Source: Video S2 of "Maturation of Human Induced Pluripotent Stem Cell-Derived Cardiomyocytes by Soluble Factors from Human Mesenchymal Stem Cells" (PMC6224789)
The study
The authors differentiate human induced pluripotent stem cells (line 253G1) into cardiomyocytes in a bioreactor, plate them for 3 days with or without human bone-marrow mesenchymal stem cells or the soluble factors these release, and compare the cardiomyocytes.

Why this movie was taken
It belongs to the motion analysis of contractility. It shows the group cultured alone (CM), without mesenchymal cells or their factors. One panel: a greyscale transmitted-light view of the plated culture, with a computed velocity colour map laid over it in at least some frames. Red means high velocity, blue low velocity; the colours are not a fluorescent stain. Plated cultures may also contain other adherent cells such as fibroblasts, and no marker tells cell types apart here. Frame interval, duration and scale are not given; no clock or scale bar is visible in the first and last frames.

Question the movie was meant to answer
Which parts of the culture move, if any, how fast, and how is the motion distributed over space and time?

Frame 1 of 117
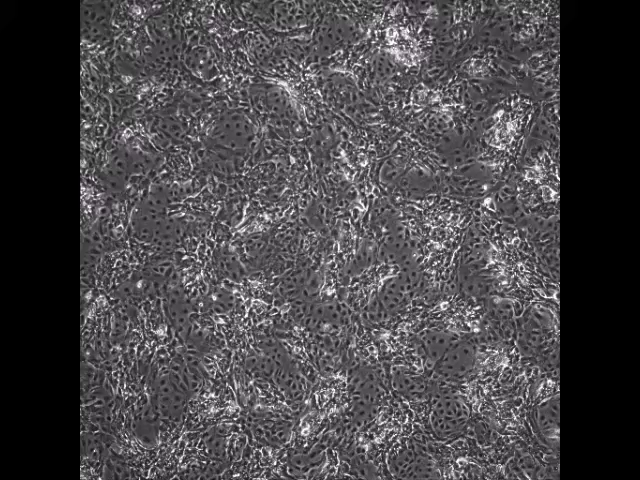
The culture is a confluent, uneven sheet of cardiomyocytes derived from human iPS cells, plated without mesenchymal cells or their factors and probably mixed with non-contractile cells. In phase-type contrast, thick, refractile clusters and strands of crowded cells form a branching network around flat islands, where thin, spread cells show well-spaced dark nuclei. The clusters could be cardiomyocyte-rich and the islands fibroblast-like or epithelial-like, but without a marker that is a guess.

In iPS-derived cardiomyocytes generally, spontaneous depolarisation opens L-type calcium channels, the entering calcium triggers further release from a still immature sarcoplasmic reticulum, and sarcomeres shorten until calcium is pumped away. Gap junctions pass the depolarisation from cell to cell, so well-coupled cells beat together, while gaps or poorly coupled cells can delay or block its spread. Passive neighbours can also be tugged through their adhesions, so motion alone does not identify a contracting cell.

The velocity map will test whether this sheet beats as one or in separate patches, and how fast. This frame carries no map at all, only the bare image of the cells, so it says nothing about whether the tissue is resting, moving or quiescent.

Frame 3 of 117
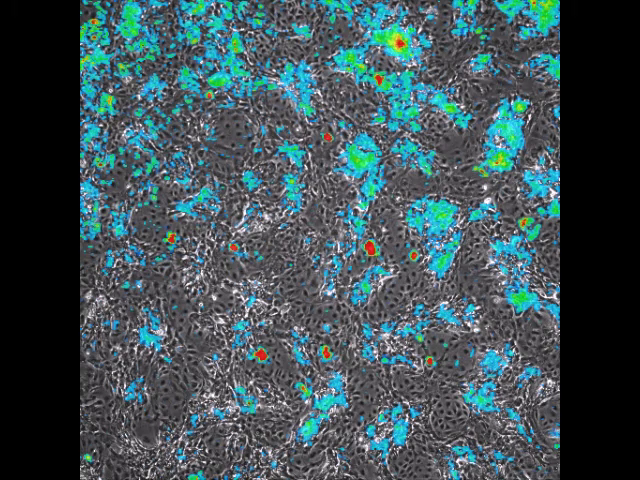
The crowded, thick clusters are moving, while most of the flat islands between them stay nearly still. This fits the earlier guess that the clusters hold most of the contractile cardiomyocytes, whose sarcomeres pull together on a piled-up, loosely anchored mass. Velocities are mostly low to intermediate and peak inside a few clusters. Several of these already slow by the second mapped frame, and motion thins out in the lower part of the culture, as would happen late in a shortening or relengthening stroke; the map shows speed, so it cannot say which.

Clusters across the field move at the same time, so they may share a beat through gap junctions or the passive cells between them, but two mapped frames cannot establish synchrony. Some small, isolated top-speed spots lie on flat islands whose neighbours are still. At least three of them sit where a small rounded body lies over the island, so they are probably loose cells or debris moving above the sheet rather than fast contracting cells.

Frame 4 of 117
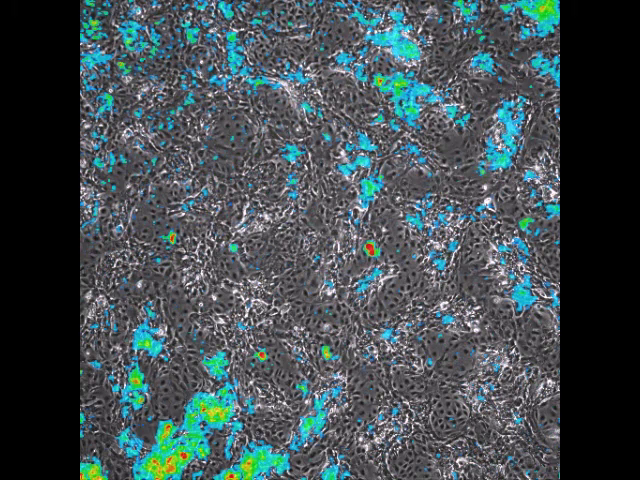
A group of neighbouring clusters at one corner of the field starts to move fast just as most other clusters slow down, so the culture is not moving in a single phase. These clusters were nearly still one frame earlier. They now reach intermediate to high speeds over a broad, continuous area, while the flat islands they border stay mostly quiet. The cells in this group are probably coupled well enough to be activated almost together, and the abrupt rise fits the start of shortening, although a late, fast relengthening would also register as speed.

The group may receive the same beat late, through slow conduction around poorly excitable islands, or may follow its own pacemaker. Whether the lag repeats from beat to beat would separate these.

Weak motion in this corner had already died away by the last view, before the fast stroke began. It therefore looks like the tail of an earlier movement, not the first part of this one.

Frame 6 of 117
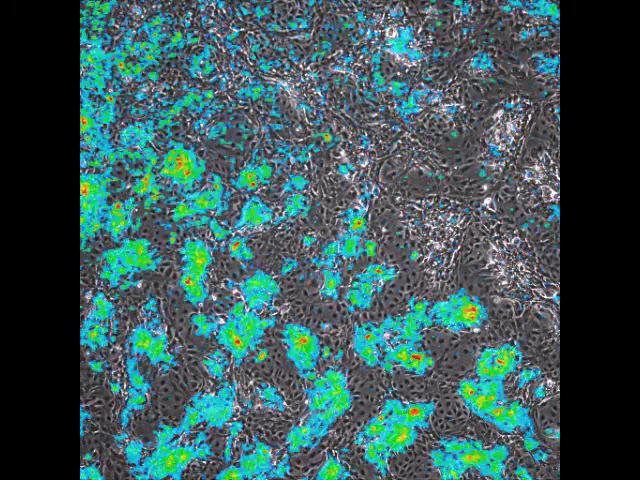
A wave of movement, probably contraction, is spreading through the sheet from the corner group that started first. Its nearest neighbours speed up one frame later. By the next frame, clusters in the middle, along the opposite lower side and up the same flank have joined, while the first group is already slowing. The far upper clusters on the opposite side are still slow or nearly still, so the front has probably not reached them.

Later clusters peak about as fast as the first, and most flat islands between them barely move. This argues against passive tugging, which should fade with distance, and favours electrical activation renewed in each cluster. The exception is the upper flank above the origin, where fine, scattered motion now speckles the islands too. The wave may be tugging them, but without a matching shift of the cells themselves this is probably noise in the map.

The signal may travel through thin cardiomyocyte strands or through coupled, non-contracting island cells. A chain of separately paced clusters could mimic this once, but not repeatedly.

The corner therefore looks like an early site, or the wave's entry point, rather than the late responder I considered. The earlier widespread motion may have been the previous beat's relaxation.

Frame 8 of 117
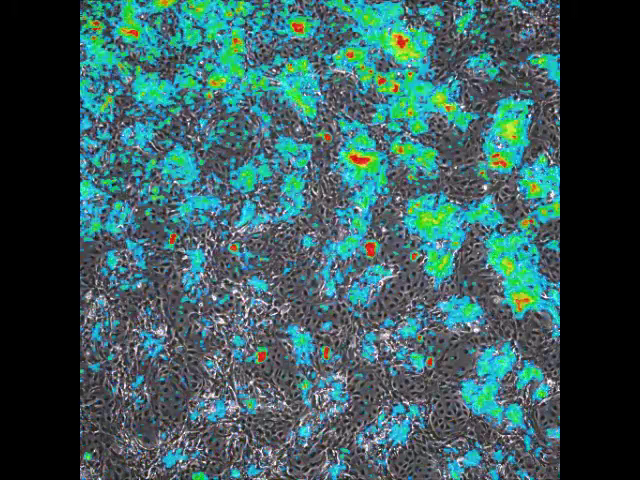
The contraction wave crosses nearly all of the sheet and reaches the far upper clusters, as the previous note predicted; only the extreme far corner has not yet fired. Clusters midway up that flank start moving one frame after the last view. The dense groups above them, still quiet then, reach intermediate to high speed one frame later. Meanwhile the corner that started first has almost stopped, and the opposite lower clusters are slowing. Full-speed motion so late and so far from the start further favours regenerated excitation over passive pull.

Each cluster's fast phase lasts only about two to three frames, less than the crossing takes, so the sheet shares one beat but does not shorten all at once. In iPS-derived cardiomyocytes generally, weak sodium current and a slow upstroke in monolayers [PMC5511281] and limited gap-junction networks [PMC13271624] slow conduction; winding paths around the quiet islands probably add delay here.

The slowed corner is probably held near peak shortening rather than relaxed. If so, a second wave of movement, relengthening, should follow the same route.

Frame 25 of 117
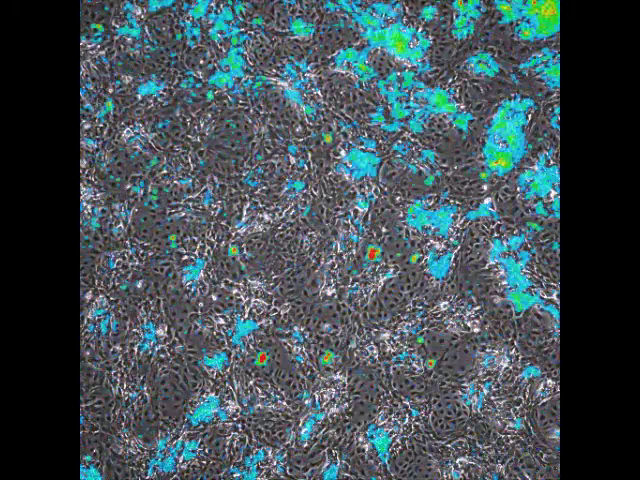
The sheet has relaxed in a slower wave and now conducts a second contraction along the same route. After the first contraction crossed, motion returned at the origin and spread through the network to the far clusters, weaker and longer-lasting than before, until most clusters moved at once. This is the relengthening predicted earlier: the same field filmed without the map shows the clusters displaced by the fast stroke, held for a few frames, then carried back during the slow one. Calcium removal, cross-bridge detachment and elastic recoil probably make it slower.

The same corner then fires first, 15 frames after its earlier onset, with no other fast wave between. Neighbours, middle and far upper groups follow over about five frames, with similar peak sites and speeds. This argues strongly against separately paced clusters and supports one pacemaker, in or beyond that corner, driving a coupled network. Most flat islands stay still.

Now the far corner still moves fast, while clusters near the origin, almost still one frame earlier, begin to relengthen. The far clusters were also finishing their slow movement as the corner fired, which supports reading the movie's first mapped motion as a previous beat's relaxation.

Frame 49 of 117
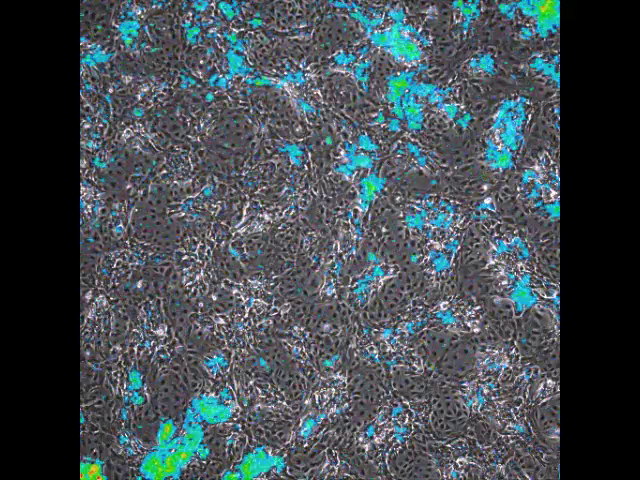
The sheet is still paced from the same corner: its clusters start moving fast again now, 45 frames after the first onset, three times the 15-frame interval noted earlier. That suggests a regular rhythm with a stable pacemaker and stable coupling. The same clusters take part and the flat islands stay mostly still, so the working network has not visibly changed.

Just before this onset, the slower relengthening wave again crossed the sheet along the contraction's route. It was more drawn out: many clusters moved for four or more frames, so nearly the whole network moved at once before the origin quieted first and the far clusters last. Calcium removal and elastic recoil would explain this longer stroke. It is unlikely to be a weaker extra beat: in the same field filmed without the map, the clusters go out and back once per 15 frames, and the slow stroke is the way back.

The far upper clusters are still moving as the origin fires, so rest is local: the next contraction begins before the last cells finish relaxing.

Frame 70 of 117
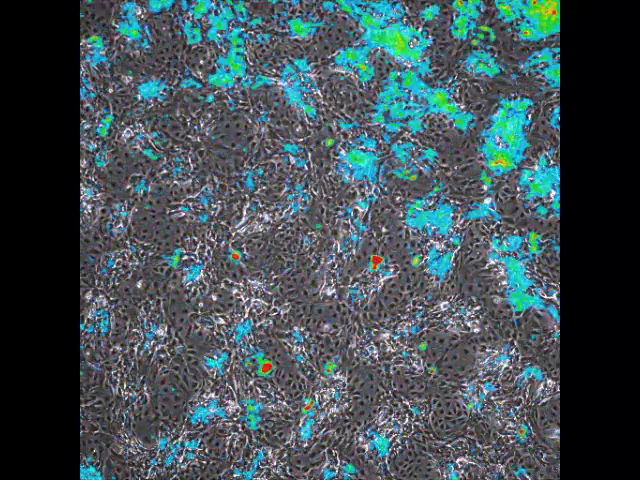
The sheet keeps its rhythm: the same corner fires again 15 frames after its last onset, which strengthens the case for one stable pacemaker in or beyond that corner. Its clusters move fast first, and successive clusters join until the far corner peaks about five frames later, a third of the cycle. By now the far clusters are slowing and those near the origin are moving slowly again, probably relengthening, the same phase as at frame 25.

One refinement to my last note: although the far clusters still move as the origin fires, many, including the long cluster on the far flank, become nearly still before their own stroke. Conduction delay therefore gives them time to finish most of their relaxation, and probably for calcium to be removed and channels to recover. I see no sign of block or re-entry.

The isolated top-speed spots stay fast after the wave leaves their surroundings, and they have crept the same way across the islands since the start. They are small rounded bodies, probably loose cells or debris drifting over the sheet, and take no part in the beat.

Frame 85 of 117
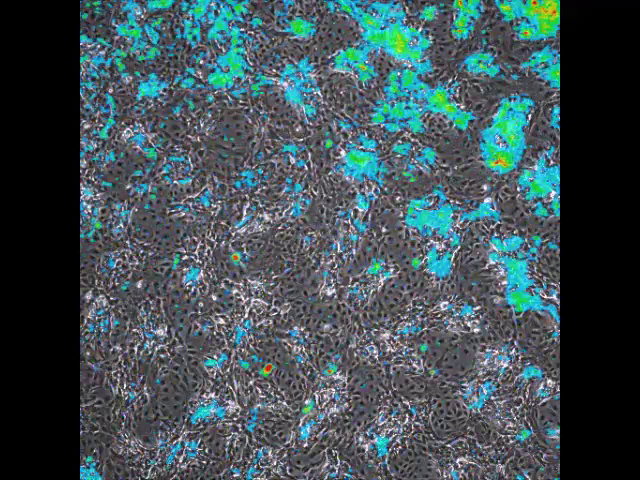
The sheet completes another beat without visible change in its working network, supporting a steady pacemaker and stable coupling. The corner clusters began moving six frames ago, 15 frames after their previous onset, and the strokes again spread through the middle to the far corner. The far clusters now match their state one cycle earlier almost patch for patch.

Even within the long cluster on the far flank, the fastest cells are again at the same end. That cluster is almost still before its stroke, peaks one frame ago and is now slowing. Such repeatability probably reflects fixed cell alignment, anchorage and local activation order.

Fine, scattered motion flashed over the flat islands of the upper flank two frames ago and has already mostly gone, much as in the first beat but not in the beats between. Passive tugging should recur with every contraction, so this is more likely noise in the map than newly recruited cells. One drifting rounded body has reached the edge of a cluster and no longer stands out as a fast spot.

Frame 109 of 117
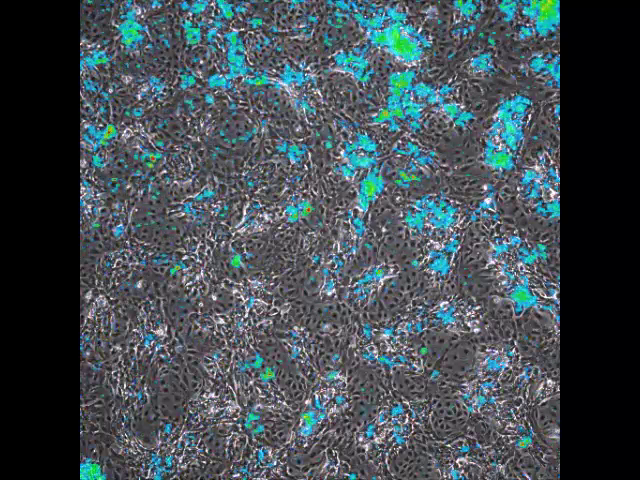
The sheet keeps its rhythm: the extreme corner begins to move again now, 30 frames (two beats) after the onset before the last view, while the larger clusters beside it are still quiet. At this phase in frame 49 they were already moving fast, so the true period is slightly longer than 15 frames. The far clusters are still finishing the preceding slower wave, so neither pacing nor coupling has otherwise visibly changed.

That wave behaves as relengthening should. It peaks near the origin, then in the middle, then in the far clusters about four frames later, close to the contraction's lag. Each cluster therefore probably holds shortening for a similar time, set by its own calcium transient and cross-bridge detachment, and relaxation largely inherits the conduction delay. The long far-flank cluster slows, pauses, then moves more gently than in its contraction, with the same end among its fastest parts, as expected if the same cells recoil. The origin rests only about two frames before firing.

The speckled motion over the upper flank's islands flared again, more strongly, as the intervening beat began, and has since thinned. Its brief, irregular return suggests noise rather than lasting recruitment.

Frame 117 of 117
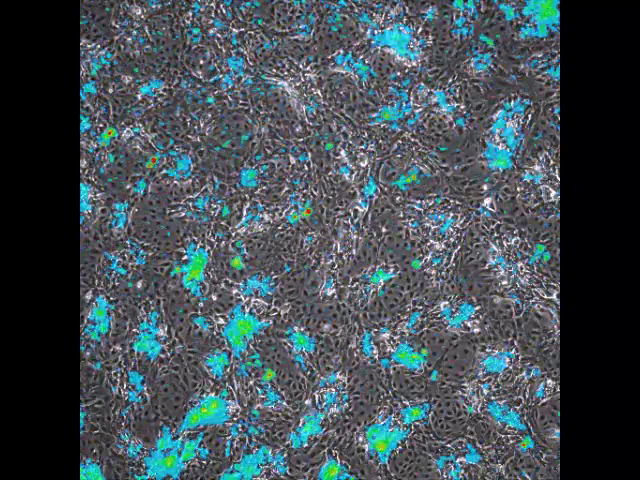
The sheet completes one more contraction wave and begins to relax from the origin. The larger corner clusters fire one frame after the last view. The stroke then fans out along both flanks and through the middle, and reaches the far upper clusters five frames after that view. The long far-flank cluster stays nearly still until its own stroke, again fastest at the same end. The wave crosses the lower side in about two frames but needs about three to climb the same distance up the field, so conduction, or its path between islands, is probably not equal in the two directions. A broad front is compatible with a pacemaker beyond the field.

Now the far clusters are slowing while slower motion spreads through clusters near the origin, which had almost stopped three frames ago. This is the start of relengthening, as calcium is presumably removed and cross-bridges detach.

The movie ends with one repeatedly paced, well-coupled cluster network, without visible block. The largely still islands may help conduct, but their electrical role remains untested.

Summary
The culture works as a coupled network of contractile clusters, probably rich in cardiomyocytes, set among flat islands that barely shorten. Each beat enters at one corner, at about frames 4, 19, 34, 49, 64, 79, 94 and 109, and reaches the far upper clusters about five frames later, a third of the cycle. Distant clusters move as fast as early ones, so excitation is probably renewed along the way, presumably through gap junctions.

The period is about 15.1 frames, with eight fast strokes and none missed. A cluster on the origin's flank moves fast for about four frames. A slower stroke of about six frames follows, peaking some seven frames after the fast one. Speed alone has no direction, but the same field filmed without the map shows it: clusters gather inward during the fast stroke, hold for two or three frames, then spread back during the slow one, once per cycle. The fast stroke is therefore shortening and the slow one relengthening, and a weaker alternate beat is unlikely. Calcium removal, cross-bridge detachment and recoil presumably limit the return. Rhythm and participating clusters do not visibly change.

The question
The movie answers partly. Where and when the culture moves is clear: about half of the field moves in nearly every beat, and a quarter or so, mostly island, in one beat at most. Movement sweeps from the origin corner (frames 4–6) to the far clusters (frames 8, 25 and 85), and slower movement then returns near the origin (frames 25 and 117). In every beat the front crosses the lower side in about two frames but takes about three to climb the same distance up the field. Local speed peaks recur in similar places (compare frames 25 and 85).

How fast is answered only relatively: fast strokes reach intermediate to high mapped speed, slow strokes usually less. Without scale or frame interval, cell speed, conduction velocity and beat rate remain unknown. Several isolated top-speed spots are small rounded bodies, probably loose cells or debris, drifting steadily over the sheet. Brief speckled motion over the upper flank's islands, in three of the eight beats, is probably noise. This movie alone cannot show any effect of mesenchymal cells.

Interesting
1. Relaxation mostly inherits the conduction delay, with local exceptions. Across the sheet, slow strokes follow fast ones by about eight frames wherever the cluster lies. Yet of two neighbouring clusters that begin shortening almost together, the lower one's slow stroke is centred one to three frames later in all seven beats that can be compared. Calcium removal, myosin type or anchorage may differ. In another iPS-derived cardiomyocyte sheet, relaxation started centrally, not where excitation did [PMC7511828], so the matching order here is not a given. Confidence in the local difference is moderate, since a speed threshold could delay weak motion. Calcium imaging with signed displacement would test it.

2. Still islands lie between clusters that beat in sequence. Their cells might conduct passively, or thin cardiomyocyte strands might bypass them. Coupled non-excitable cells are known to slow conduction elsewhere [PMC7113375], which might also contribute to the uneven front. The stillness is clear; the route is unknown. Voltage imaging, then troponin and connexin 43 staining of the same field, and cutting selected bridges, would distinguish these.

3. One entry site holds its rhythm well within a frame over eight beats. This suggests a dominant pacemaker in or beyond the corner, although unreported electrical pacing could look alike. Regularity is certain, its source is not. Wider-field voltage imaging, local ablation and HCN-channel block would test it.

